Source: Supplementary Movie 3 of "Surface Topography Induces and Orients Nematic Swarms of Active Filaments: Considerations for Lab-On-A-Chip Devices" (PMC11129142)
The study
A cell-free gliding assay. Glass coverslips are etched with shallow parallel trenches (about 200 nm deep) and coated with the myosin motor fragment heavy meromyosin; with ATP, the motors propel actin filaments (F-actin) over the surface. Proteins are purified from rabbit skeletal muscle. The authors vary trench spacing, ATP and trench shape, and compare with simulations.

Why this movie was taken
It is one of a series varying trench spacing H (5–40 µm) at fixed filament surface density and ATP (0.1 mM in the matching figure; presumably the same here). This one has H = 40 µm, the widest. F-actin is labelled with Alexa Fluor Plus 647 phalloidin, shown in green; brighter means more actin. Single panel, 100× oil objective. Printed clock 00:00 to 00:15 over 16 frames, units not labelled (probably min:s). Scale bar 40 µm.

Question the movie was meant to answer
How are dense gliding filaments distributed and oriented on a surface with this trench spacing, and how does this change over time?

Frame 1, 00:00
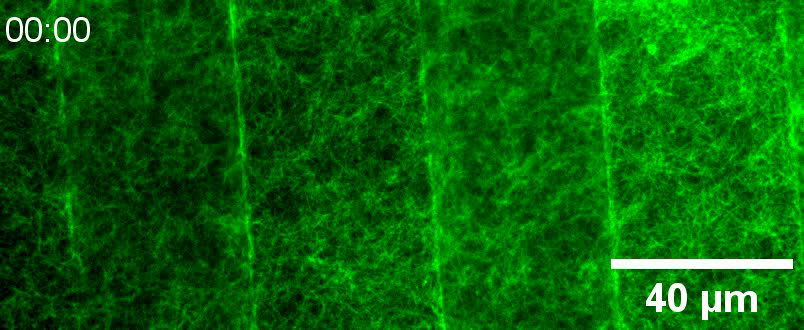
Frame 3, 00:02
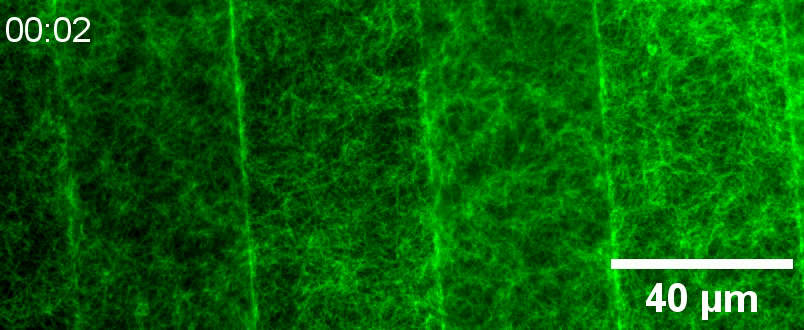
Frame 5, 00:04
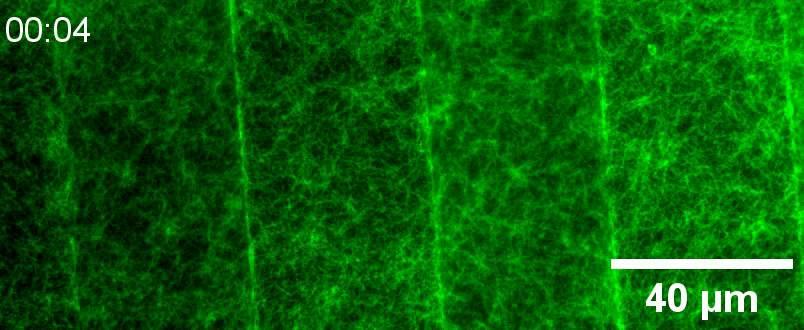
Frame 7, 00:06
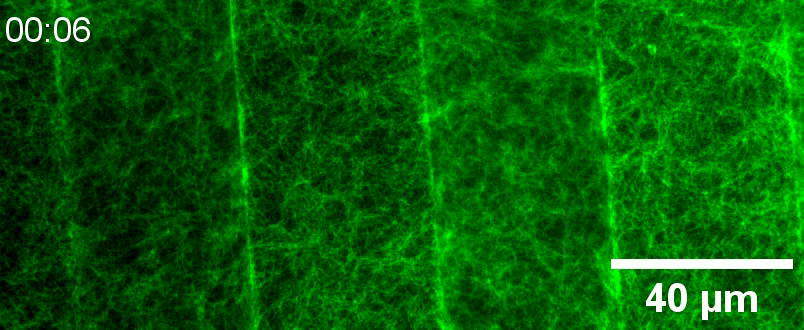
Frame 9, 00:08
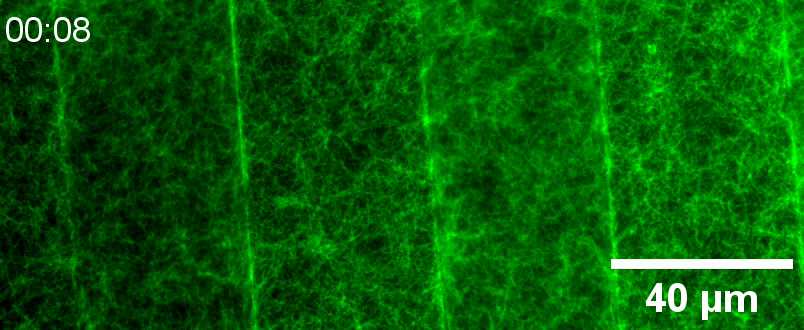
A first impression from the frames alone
Wall alignment reaches only a few µm here, too short by itself to explain filled aligned strips at 20 µm spacing. In these frames alignment is strong on the tracks and nearly gone about 3–5 µm away. The summary says that at about 20 µm spacing aligned actin fills every second strip. If each wall simply imposed order that decays over this distance, the middle of a 20 µm strip, 10 µm from either wall, should still be disordered. Inference: order may be cooperative, with a threshold spacing below which filaments leaving one wall meet the other before losing direction, so that order reinforces itself. Local density or time since ATP addition could instead differ between movies. The companion movie is not shown here, so the comparison rests on the summary.

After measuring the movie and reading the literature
Wall alignment alone cannot fill aligned actin strips
In one movie, moving actin filaments line up with shallow steps only within about 2–4 µm, yet in a companion movie 20 µm trenches are aligned all the way across, so wall guidance simply added from two sides does not account for the filled strips; the cause of the difference is untested.

What cannot be tested comes first: no samples matched for density and running time across spacings, no hysteresis, and one movie per condition. What follows separates what is seen from what is inferred.

Seen. In the 40 µm movie, filaments align beside the wall and lose alignment quickly. Order falls from 0.68 at 0.75 µm to 0.11 at 2.25 µm and zero by 4–5 µm; 8 of 8 wall sides are at most 0.08 in size at 4–6 µm. The innermost 1.5 µm is partly the bright track, as a synthetic line shows; the tail beyond is real. The first reader's observation is confirmed.

The same measure finds strong order in the 20 µm companion: 4 of 4 trenches hold 0.31–0.46 at 4–6 µm from either wall, and 0.43 at 9 µm where two added wall profiles predict -0.01. Simple addition fails for these trenches, assuming the 40 µm profile represents a single wall.

The reader's mechanism, a threshold spacing at which filaments from one wall reach the other, is weakened. The hills of the same movie, about 21 µm between walls, are disordered by 4–6 µm in 4 of 4, although the coarsest filter shows weak hill order of 0.11–0.18. In the 1 mM ATP movie, spacing fixed at 20 µm, interior order melts in 3 of 3 trenches within about 1.5 min while edge order stays 0.72–0.76 over frames 31–147; it is lower in frame 1 and in sampled frames after 150.

Inferred. A collective nematic state, oriented by walls and retained at higher density in trenches, fits best. Filled trenches are about twice as bright as hills; 40 µm strips show no such enrichment. Trench order and relative brightness fall together (rho 0.87–0.92), but neither consistently leads, local brightness does not predict order within filled trenches, and ATP changed too. Density as cause is therefore untested, and unequal density or timing between movies remains possible.

The source already holds the central idea: wall bias passed between neighbours, decay before the centre of wide trenches, strongest order when boundary layers overlap (Figs 4, 5, 8). Its model draws filaments into trenches (Fig 3), and its zigzags show 20 µm spacing alone is not enough (Fig 7). New is only the measured short reach against a simulated λ near 10 µm, with different order measures, and the failed addition. Bacteria in slits show a similar inward-propagating layer.

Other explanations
1) Linear addition of two wall profiles: contradicted in 4 of 4 filled trenches, assuming the 40 µm profile is a fair single-wall profile. At 5 µm, order does not exceed addition (0.09 measured, 0.18 predicted at 2.25 µm). <5%.
2) Threshold in spacing alone, filaments from one wall meeting the other (the reader's form): disfavoured by 4 of 4 disordered hills and 3 of 3 melting trenches. Spacing may still be necessary, and hills differ from trenches because the edge barrier is one-sided. About 15% as sole cause.
3) More actin or longer running time in the 20 µm movie: not excluded. The authors state fixed density and ATP, but no movie timing or exposure. It cannot explain trench against hill in one field. About 15% as the main reason 40 µm lacks bands.
4) Imaging artefact (line halo, focus, scale): explains order inside about 1.5 µm only; alternate strips differ in focus but all 4 are disordered at 40 µm. <5%.

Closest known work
PMC11129142 (source, opened in full): same system, boundary layers, collective enhancement and trench bands. Left as new: only the measured experimental reach (2–4 µm, one movie), the failed addition, and the comparison of interior with edge during melting.
PMC5493932 (E. coli in slits, opened at passages): nearest other paper opened. Alignment 'proceeds from a boundary layer near the slit walls and propagates inward' and is weaker in wider slits. It differs in growing cells and order persisting in wide slits.
PMC7749307 (opened at passages): theory of polar and nematic patterns with no external walls; background only.
PMC6432127 and PMC12197311 and PMC9637202: not opened, abstracts only; passive confined polymers and wet active boundary layers.

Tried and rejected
Local brightness predicting local order inside filled trenches: no relation (rho 0.04–0.10).
Which falls first in si_008, order or trench enrichment: half-fall frames disagree between 3 trenches, and increment correlations peak at no consistent lag.
Reinforcement at 5 µm: none; order is at or below addition.
Trench side against hill side at 40 µm: the 39 µm strips, probably trenches, have a slightly longer tail (0.16 against 0.05 at 2.25 µm), but only two of each and identity inferred, so not claimed.
Coarse filter (1.2 µm): gives weak hill order of 0.11–0.18 at 3–8 µm, against the reading.
Hysteresis: not testable.
Literature searches found nothing closer than the source.

